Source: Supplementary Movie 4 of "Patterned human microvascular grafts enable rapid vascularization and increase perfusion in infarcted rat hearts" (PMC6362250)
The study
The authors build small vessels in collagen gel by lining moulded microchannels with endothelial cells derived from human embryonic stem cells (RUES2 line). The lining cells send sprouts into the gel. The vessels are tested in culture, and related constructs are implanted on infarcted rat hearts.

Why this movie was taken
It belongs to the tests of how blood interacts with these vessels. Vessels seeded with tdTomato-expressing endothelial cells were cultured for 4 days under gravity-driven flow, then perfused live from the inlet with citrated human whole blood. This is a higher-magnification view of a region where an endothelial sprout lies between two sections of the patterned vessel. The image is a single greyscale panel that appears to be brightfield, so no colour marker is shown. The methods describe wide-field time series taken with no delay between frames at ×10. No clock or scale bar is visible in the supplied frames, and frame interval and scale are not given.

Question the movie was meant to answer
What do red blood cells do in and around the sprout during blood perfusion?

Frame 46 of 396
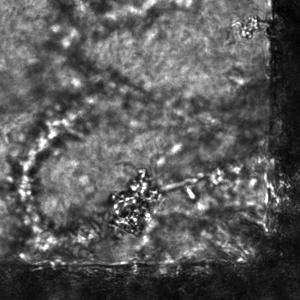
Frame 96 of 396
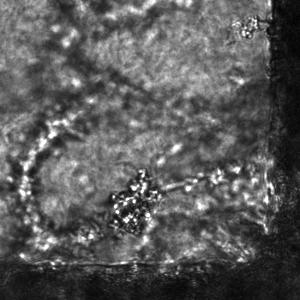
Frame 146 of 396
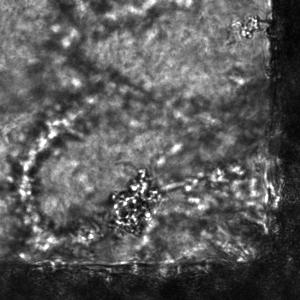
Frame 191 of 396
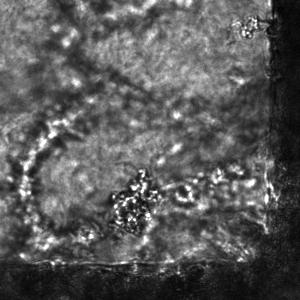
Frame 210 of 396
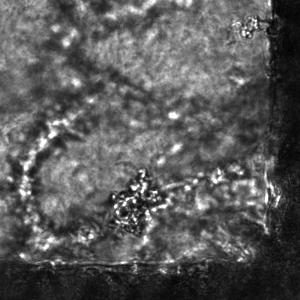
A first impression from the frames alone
The cluster takes in repeated arrivals and stirs, yet its outline stays fixed. Seen: single bodies (about frame 85), the ring or short train (about 204-248) and the slow pair (about 360-395) all disappear into the near edge. Inner spots rearrange around arrivals and are mostly quiet between them, and the outline hardly changes. Inference: either cells leave at the rate they arrive through an unseen exit, or a deep pocket holds them out of the plane. Sustained inflow needs an outlet for plasma at least, so the cluster could be a filter that passes fluid and holds cells, effectively concentrating blood at a sprout tip.

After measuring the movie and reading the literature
Red cells stir a fixed-outline sprout pocket
In one movie of a lab-grown vessel sprout, five out of five arrivals of red cells or cell groups entered a mass at the sprout's end and stirred it while its outline stayed nearly fixed; whether cells are stored there, or leave at a depth the movie cannot see, is untested.

The observation stands for one mass in one movie. Five of five arrivals (frames about 17, 85-90, 180, 205-248, 380-390) enter the mass and its core stirs. The bodies do not disappear at the near edge; they cross it in about ten frames and stop near one place, displacing earlier bodies. Core motion lags entrance motion by 20-25 frames (r=0.81; 0 of 270 circular shifts reached it). The outline is nearly fixed: 14-36% of inner pixels change clearly against at most 2.1% just outside, with gel drift about 0.1 px. Two corrections: bodies creep for 50 or more frames after arrival, and one stirring bump near frame 110 has no separate arrival. The rim and the ring outside also darken slightly late on, so the outline is not perfectly unchanged.

The interpretation cannot be decided. It needs depth, a fluid tracer and a cell count, and none can be had from one brightfield plane. My own reading, a nearly blind end that holds cells, is a guess at about 50%. Far-side motion falls from 3.83 to gel level, and later arrivals travel less (9.1, 9.5, 5.9, 0.7 px), but with n=4 this ordering has p about 0.17, the arrivals differ in size, and arrival 5 outran arrival 4 over ten frames. A second zone in the mass was active at frames 210-265 and was not followed. Against full storage, brightness rises by about one arrival's worth, not five; against a closed end, faint bands leave the far side early, though a velocity fit did not confirm them. Flow in the sprout also slowed in frames 281-360 as another sprout became active, so pressure may have changed.

In Movie 3, two of two pockets measured keep stirring at 12-16 against 1.3 in gel; one has a stable outline and the other still grows. Moving contents in a filled sprout are therefore ordinary here. No other movie tests the rest.

The source paper, the nearest work I opened, already says cells in sprouts stop in presumed dead ends, citing Movie 3, while presenting this movie as passage through a bridge. Fig. 3 and Supplementary Fig. 6 do not settle it. What remains is small: at this site, passage beyond the mass is not clearly visible. A focused stack with a plasma tracer would decide.

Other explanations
(1) True bridge with cells leaving out of focus, as the source caption says: about 27%. For: faint early far-side bands; too little brightness gain for full storage. Against: cells slow from about 1 to about 0.1-0.3 px/frame inside (hand reading of), and far-side activity later falls to gel level, though cells leaving straight down would not be seen. (2) Deep reservoir or settling out of the plane: about 18%. For: no need for visible growth. Against: nothing decisive. (3) Static clump over the lumen with no holding of cells: about 5%. For: rim spots are static. Against: central spots move after arrivals. Drift or focus artefact as the source of the stirring is excluded by drift below 0.25 px and quiet control regions. A pressure change could act with any of these: mid-sprout velocity fits are 0.55 and 0.40 px/frame in frames 281-360, then 0.8, while the upper sprout becomes active from about frame 200-270.

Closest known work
Nearest opened: PMC6362250 (source paper; keyword passages). Same: red cells enter sprouts and stop in dead ends, same device. Different: it reports this movie as passage through a bridge and gives no time course of the mass. Left as new: the stirring lag, the nearly fixed outline and the possible arrest at this particular site. PMC6045577 (opened by keyword): mouse cornea live imaging that mentions blind-ended sprouts and uses passing erythrocytes to find flow direction; no packing in the passages returned. Not opened, seen only as search results: PMC6395687 and PMC5890277 (particle clogging and cake in microfluidic filters), PMC13334891 (capillary stalling review). Seven searches of titles and abstracts gave no direct match, which is weak evidence of absence.

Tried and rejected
Automatic outline: merged with surroundings. Brightness balance: gain is about one arrival's worth, against full storage in plane, but unreliable because contrast depends on focus. Far-side velocity fit: 0-0.2 px/frame, probably fixed structure, not usable; it failed to confirm the early sloping bands seen by eye. Mid-sprout fit for frames 81-120 gave 0, and neck fits for 241-320 gave 0-0.05, locking on to fixed structure. Left arc as exit: bands there drift toward the mass and begin only after about frame 210-270, so it is not shown to be the outlet; a region just left of the mass did rise to 1.37 in the fifth block, so a sideways exit is not ruled out. Declining travel as a jam: p about 0.17, arrivals differ in size, and a second zone in the mass was not followed. Movie 3 gel box: darkened-area measure also rose in gel, so only the stirring comparison was kept.

